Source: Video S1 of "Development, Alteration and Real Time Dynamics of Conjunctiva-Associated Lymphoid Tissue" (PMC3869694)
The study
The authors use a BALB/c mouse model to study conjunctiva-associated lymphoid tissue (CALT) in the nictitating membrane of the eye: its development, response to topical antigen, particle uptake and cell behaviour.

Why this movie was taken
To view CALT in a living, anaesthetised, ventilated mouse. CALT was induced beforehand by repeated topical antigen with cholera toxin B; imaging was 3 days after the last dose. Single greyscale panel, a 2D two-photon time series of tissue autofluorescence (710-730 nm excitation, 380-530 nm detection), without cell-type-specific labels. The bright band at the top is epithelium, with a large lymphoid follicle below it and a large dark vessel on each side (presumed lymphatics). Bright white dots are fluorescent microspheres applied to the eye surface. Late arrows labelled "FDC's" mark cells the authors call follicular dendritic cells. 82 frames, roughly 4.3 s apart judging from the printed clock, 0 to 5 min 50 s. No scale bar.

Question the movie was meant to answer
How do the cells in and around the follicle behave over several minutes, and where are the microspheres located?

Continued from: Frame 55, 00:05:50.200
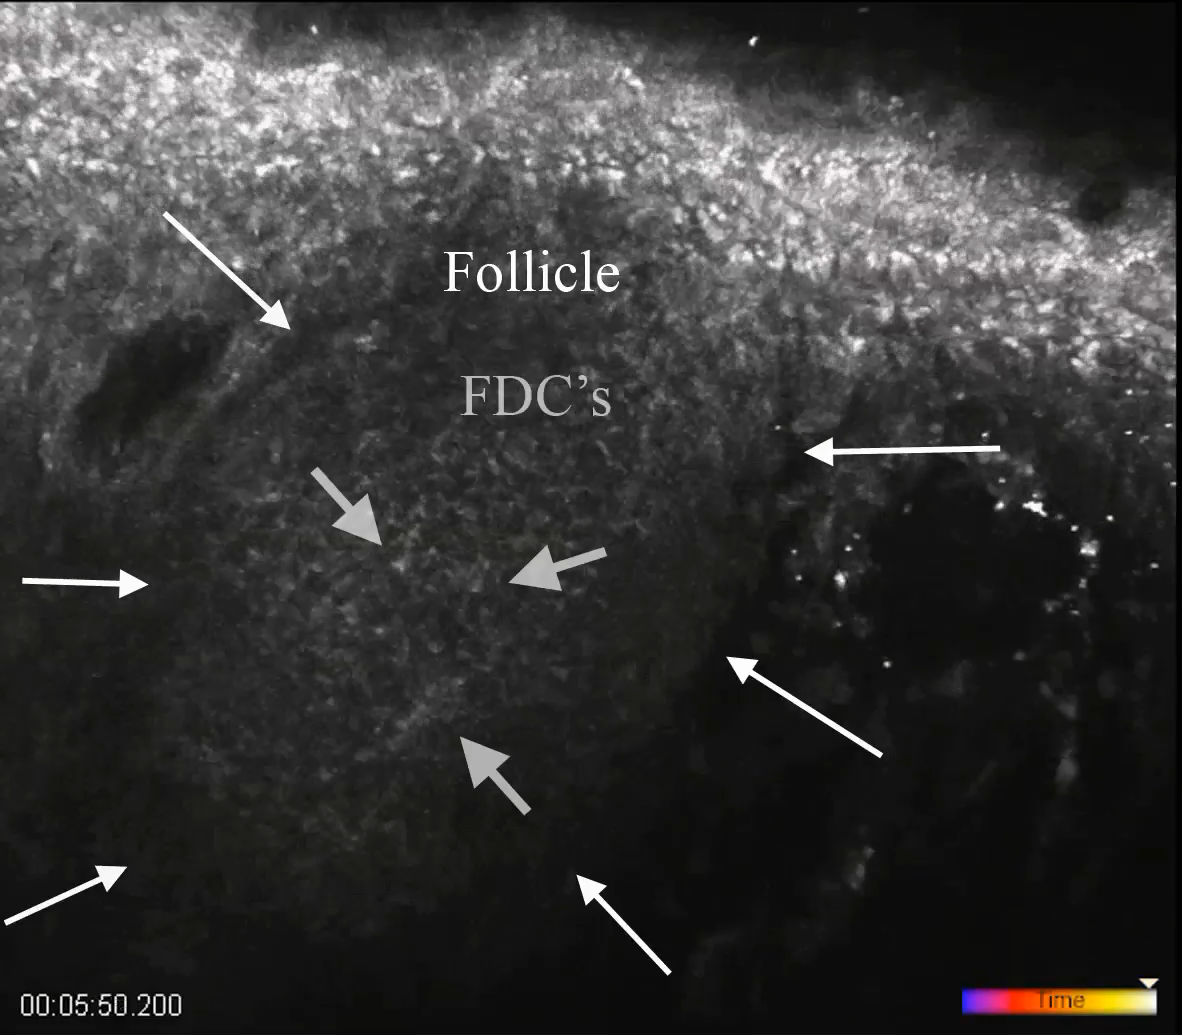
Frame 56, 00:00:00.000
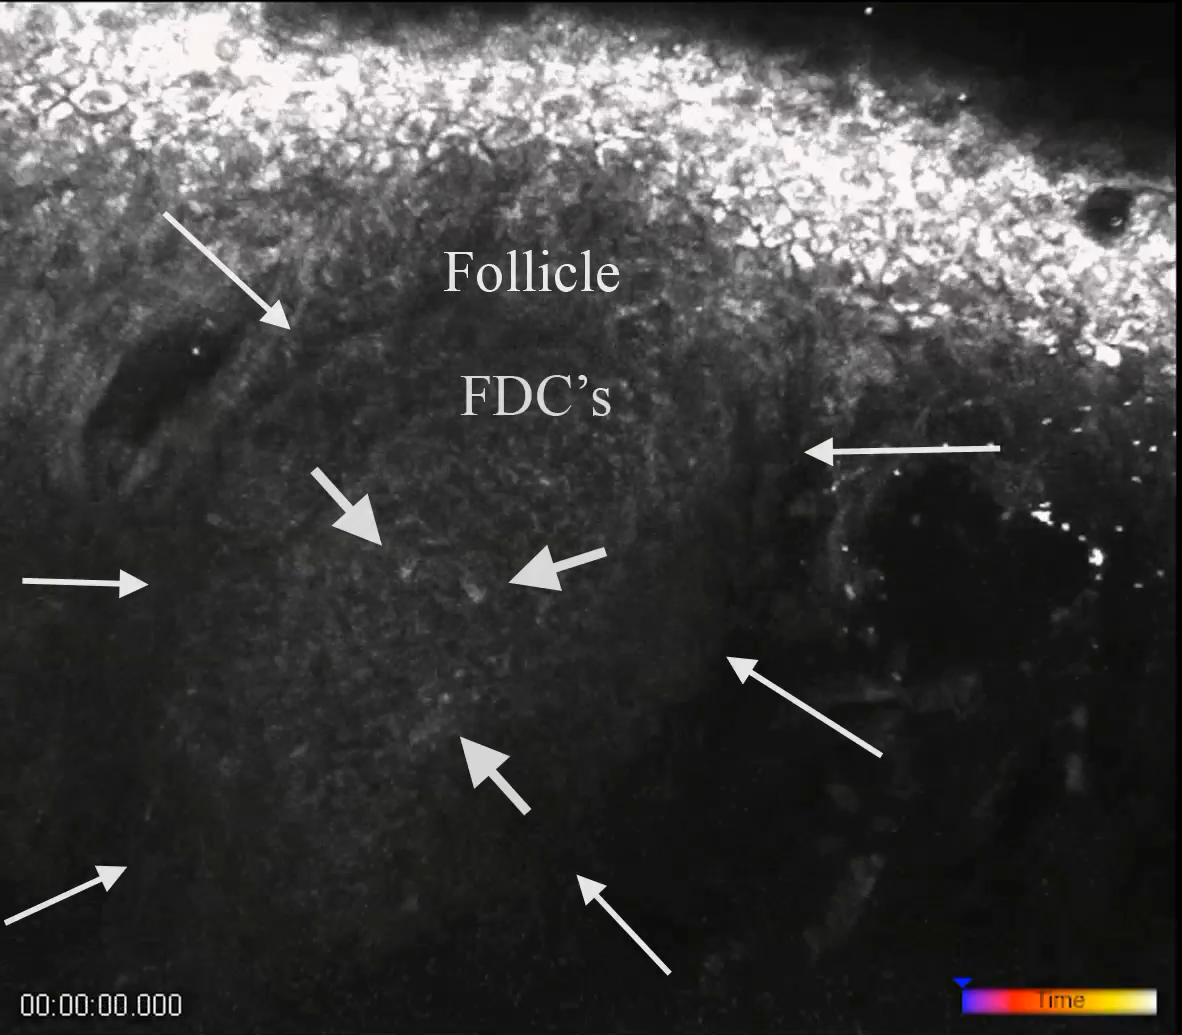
The clock has reset, so this is another replay and the follicle has not changed state. With the authors' arrows now overlaid on the opening view, the two central cells marked as follicular dendritic cells stand out separately, and only a faint patch lies where the low strand is clear at the end. Both sites carry signal at start and finish, as expected of anchored stroma, although resting macrophages would also fit.

The epithelium is brighter and more crisply outlined at the start, while the follicle's average signal is almost the same at both ends. The epithelial signal fell by about a fifth up to 4:05 and then largely recovered between 4:54 and 5:08. Neither bleaching nor a general metabolic decline would reverse within 14 seconds in step with a tissue slip, so different planes through the tissue remain the better explanation.

Far-rim microspheres match closely across the recording, supporting retention there. Near-rim spheres form a different pattern at start and end, so retention of individual spheres on that rim is shown only over shorter intervals; none is evident among the marked cells.

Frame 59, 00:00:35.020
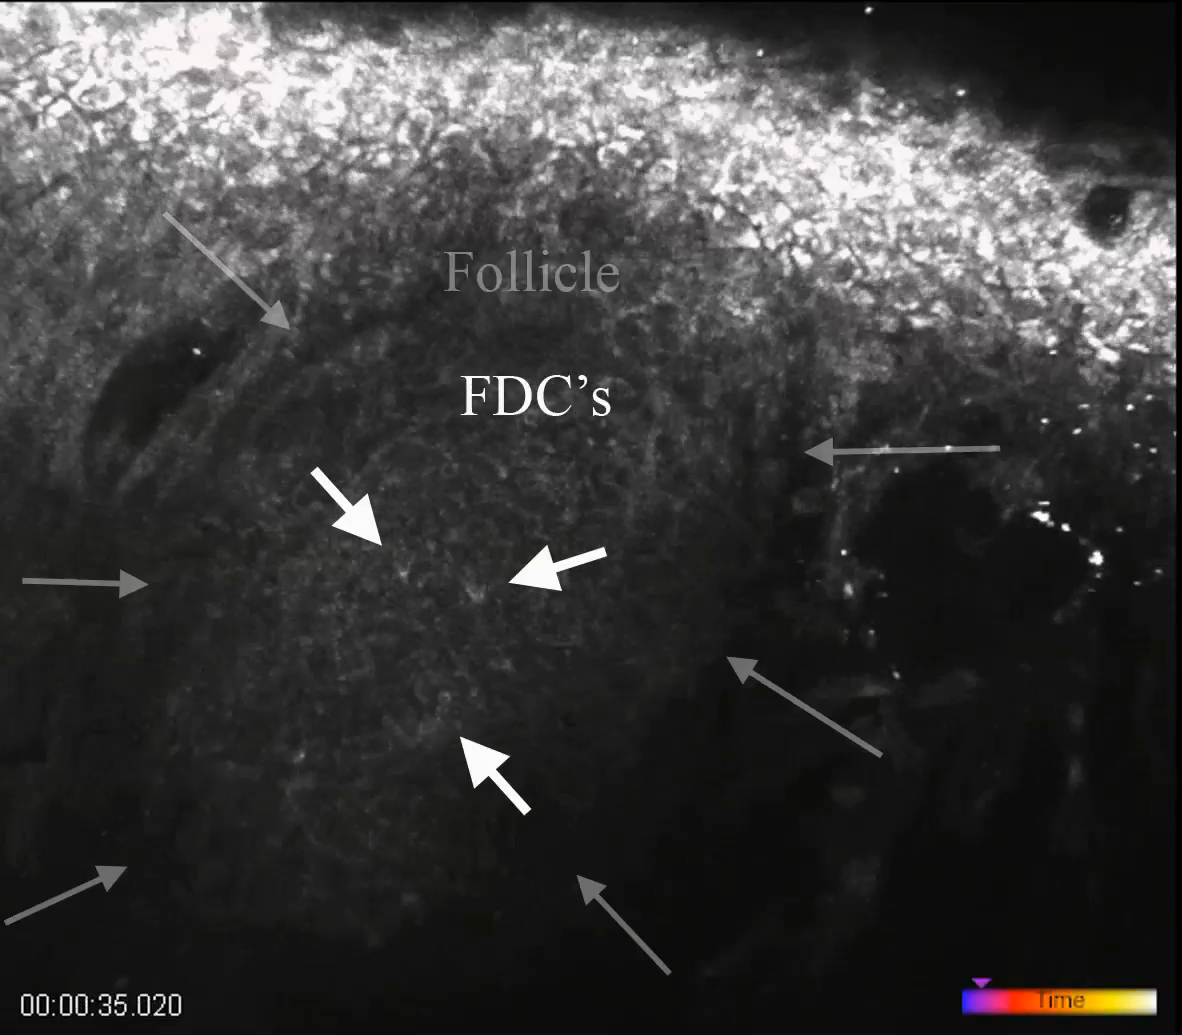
The follicle's marked cells stay anchored through this replay of the opening 35 seconds. The right-hand cell of the central pair fades within seconds and is distinct again by 0:35 in nearly the same place, while its partner weakens. The lone microsphere in the smaller presumed lymphatic also dims and returns beside its wall. A cell and an inert bead behaving alike point to tissue moving through focus, not to cell activity or lymph flow. Microspheres on both rims of the larger vessel hold over this shorter interval, and none is clear among the marked cells.

The epithelial cells lose some brightness and crispness as their cavity narrows, fitting the same shift. Parallel strands beside the smaller vessel sharpen by 0:21; they are probably matrix or elongated stromal cells along the vessel's edge. The fine grain around the marked cells changes more than either epithelium or vessel edge, so focus alone does not account for it and crawling lymphocytes probably contribute.

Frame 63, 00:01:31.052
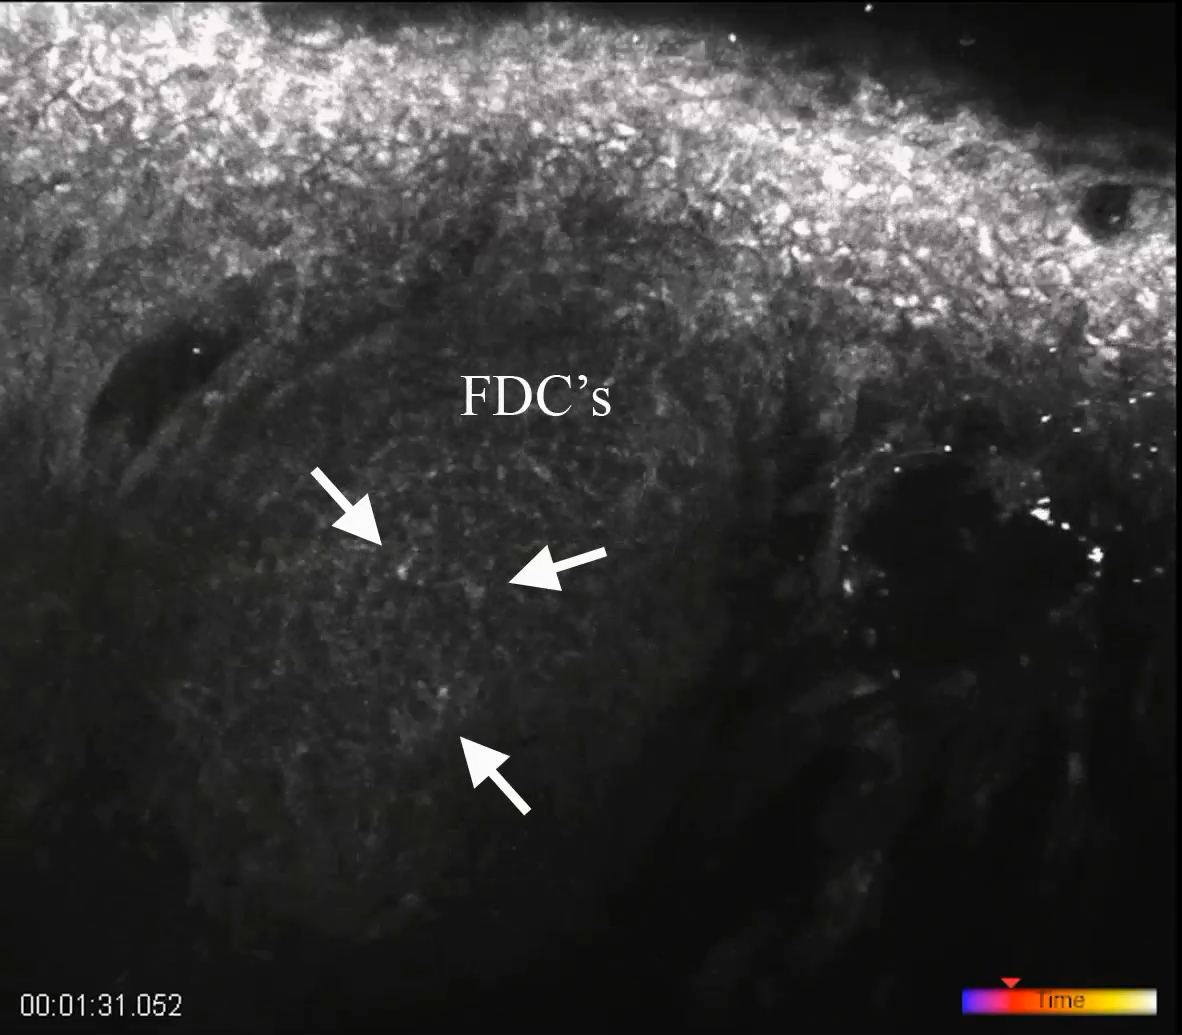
The larger presumed lymphatic now shows what may be holding some of its microspheres. A thin strand arches over the edge of the dark lumen toward the follicle side, clearest from 1:03 onward, and a sphere at its end and another just below it keep nearly the same places. The strand could be flattened endothelium or an elastic fibre in the wall. Second-harmonic light from collagen, near 360 nm, would fall outside the detected band. Spheres caught at a wall fit this better than spheres carried in lymph, though a thin phagocyte is not excluded. The far-rim chain also holds, while another sphere above the lumen comes and goes, probably with focus.

In the follicle, the marked pair swap prominence without moving: the left cell brightens by 0:49 and the right fades by 1:31. A compact bright spot becomes distinct near the low arrow from 1:17, close to the marked strand. Anchored cells passing through focus would do this. The epithelium softens unevenly as well. The grain between the marked cells keeps changing, which fits crawling lymphocytes, but no single one can be followed by eye.

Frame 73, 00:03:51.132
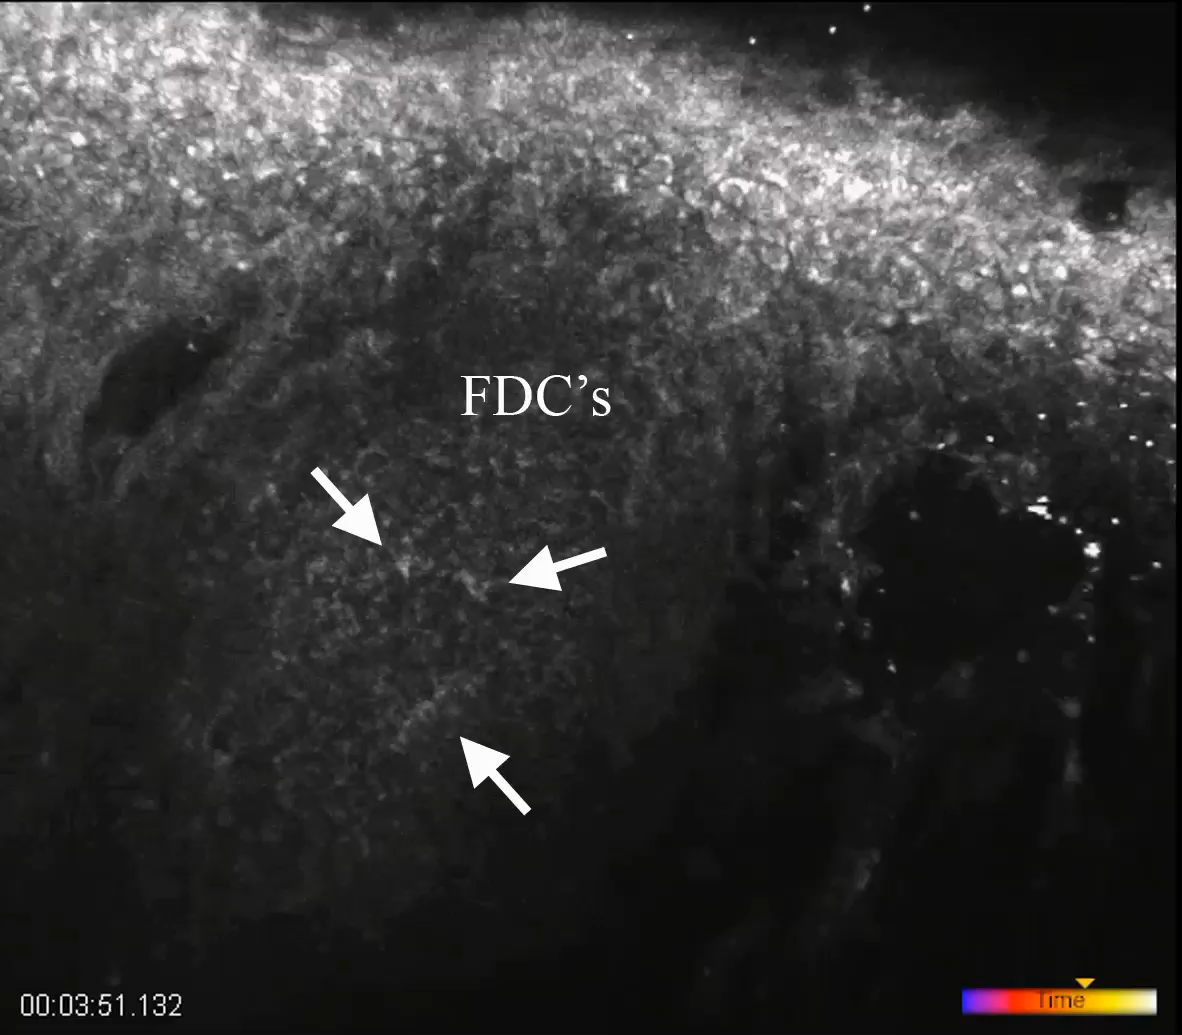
The follicle's marked stroma stays in place as more of it comes into view. The left cell of the central pair holds, the right one is distinct again by 2:13, and a diagonal strand emerges at the low arrow by 2:41, over the site of the earlier compact spot. The spot was probably part of that strand's cell, so an anchored follicular dendritic cell tilting into focus fits better than a process growing out, although a fibre or resting phagocyte could look similar.

In the larger presumed lymphatic, the sphere above the lumen that came and went is bright again by 1:59, and afterwards fades and returns at the same spacing from the one on the arching strand, as a fixed bead crossing focus would. Another brightens within the dark lumen by 3:23, where a dim spot already lay at 0:00, and is in nearly the same place 28 seconds later. Brisk flow should have removed it, so it probably touches wall just outside this plane, or the lymph there is nearly still.

Bright deep epithelial cells persist to 3:23 and are lost by 3:51, probably leaving focus.

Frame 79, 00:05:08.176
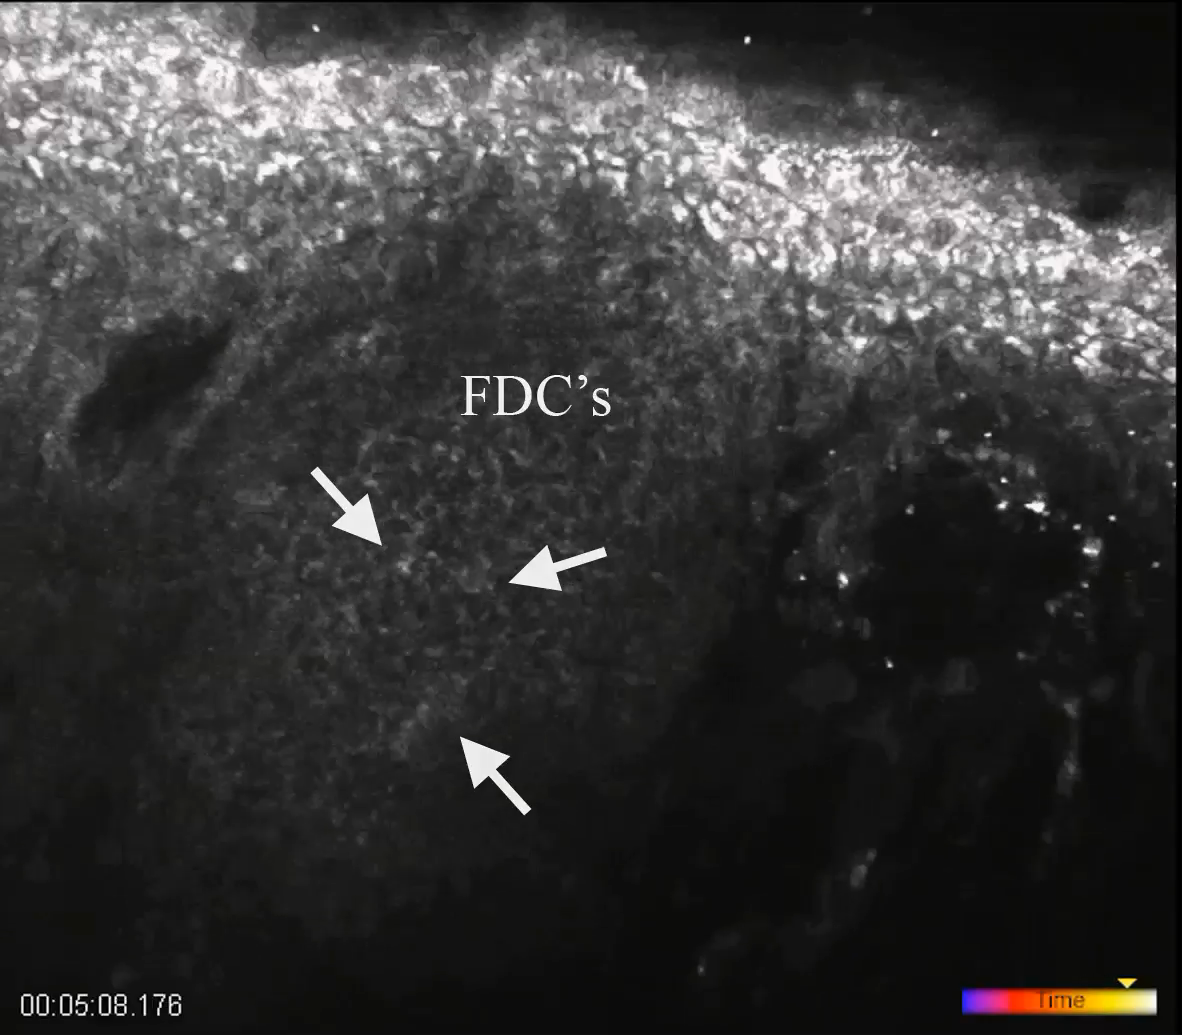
The microspheres around the larger presumed lymphatic remain held, and one appears to rest against a cell. A small rounded body, faint beside the sphere at the end of the arching strand since about 3:51, is bright by 4:40. The sphere stays distinct at its edge to 4:54 and is only faint by 5:08, while the body keeps its place. It could be a phagocyte holding the sphere or an endothelial cell bulging into view, although a blurred cluster of spheres is not excluded. The sphere within the dark lumen is clear at 4:12 and again at 5:08 in nearly the same place, though dim between. That favours wall contact near the focal plane over free suspension in lymph.

The marked follicular cells stay anchored to 4:54, with the low strand sharpest from 4:26. By 5:08 the right-hand cell and strand soften as the epithelium turns crisp and rounded bodies appear below the larger vessel, the same tissue slip described before. The left-hand cell survives it in place, so it probably extends through both planes.

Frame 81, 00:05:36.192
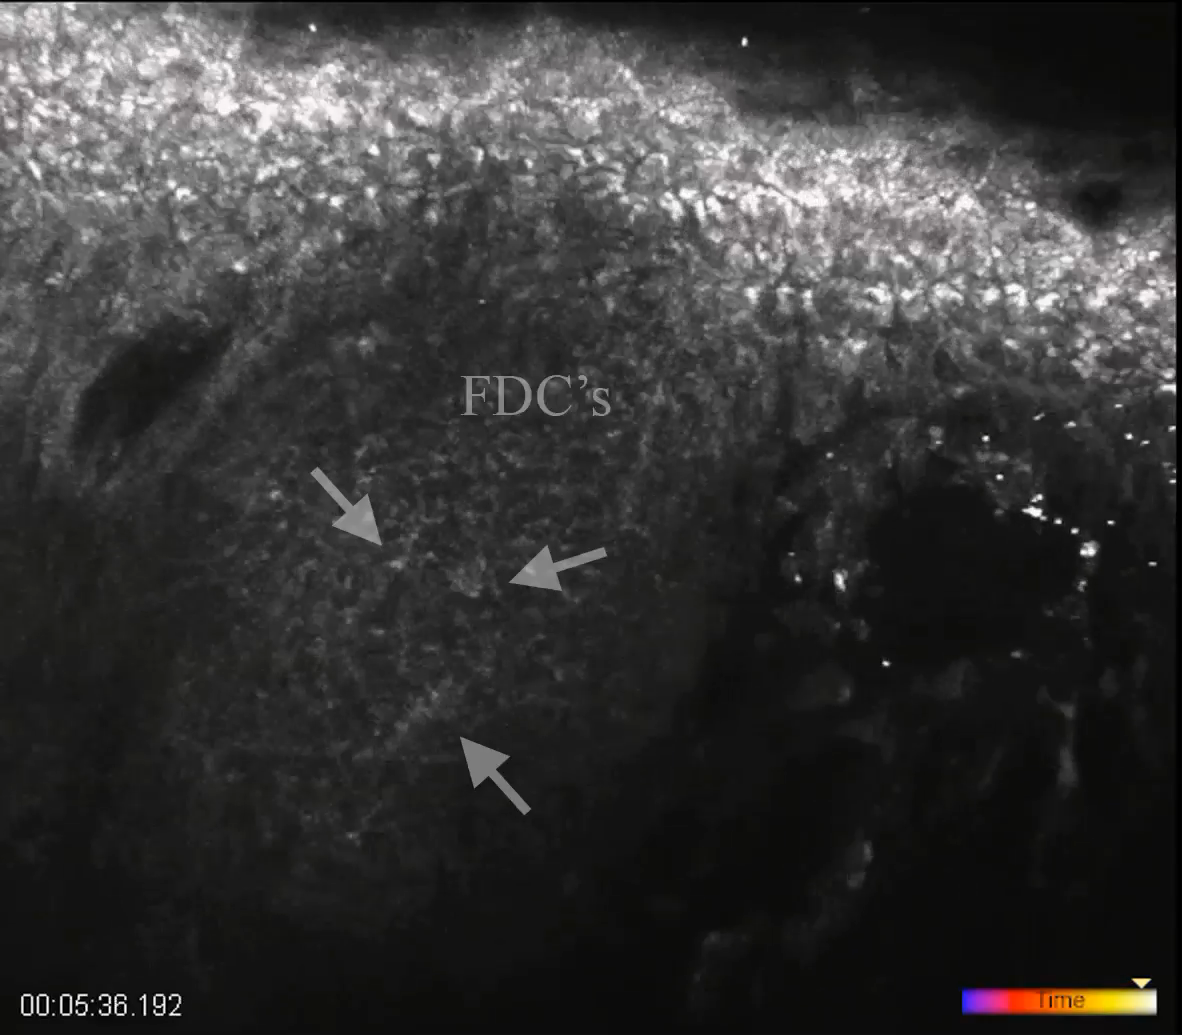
The microspheres move with the tissue rather than through it. Between 5:08 and 5:36, spheres on both rims of the larger presumed lymphatic and those on the eye surface shift by a similar small amount in the same direction. Whole-tissue displacement would do this, while separate cells or flowing lymph should not. The sphere in the dark lumen dims without a visible path by 5:22 and is gone by 5:36, more likely leaving focus than being swept away. Spheres appear under the adjoining epithelium as some deeper ones fade, so the tissue may be tilting as well as sliding.

In the follicle, the right-hand marked cell and low strand sharpen again as the left-hand cell weakens, supporting anchored stroma crossing the focal plane. A spot, probably a microsphere, appears between epithelium and follicle by 5:36. Antigen often passes through this zone in other mucosal lymphoid tissue, but no approach or carrier cell is visible here.

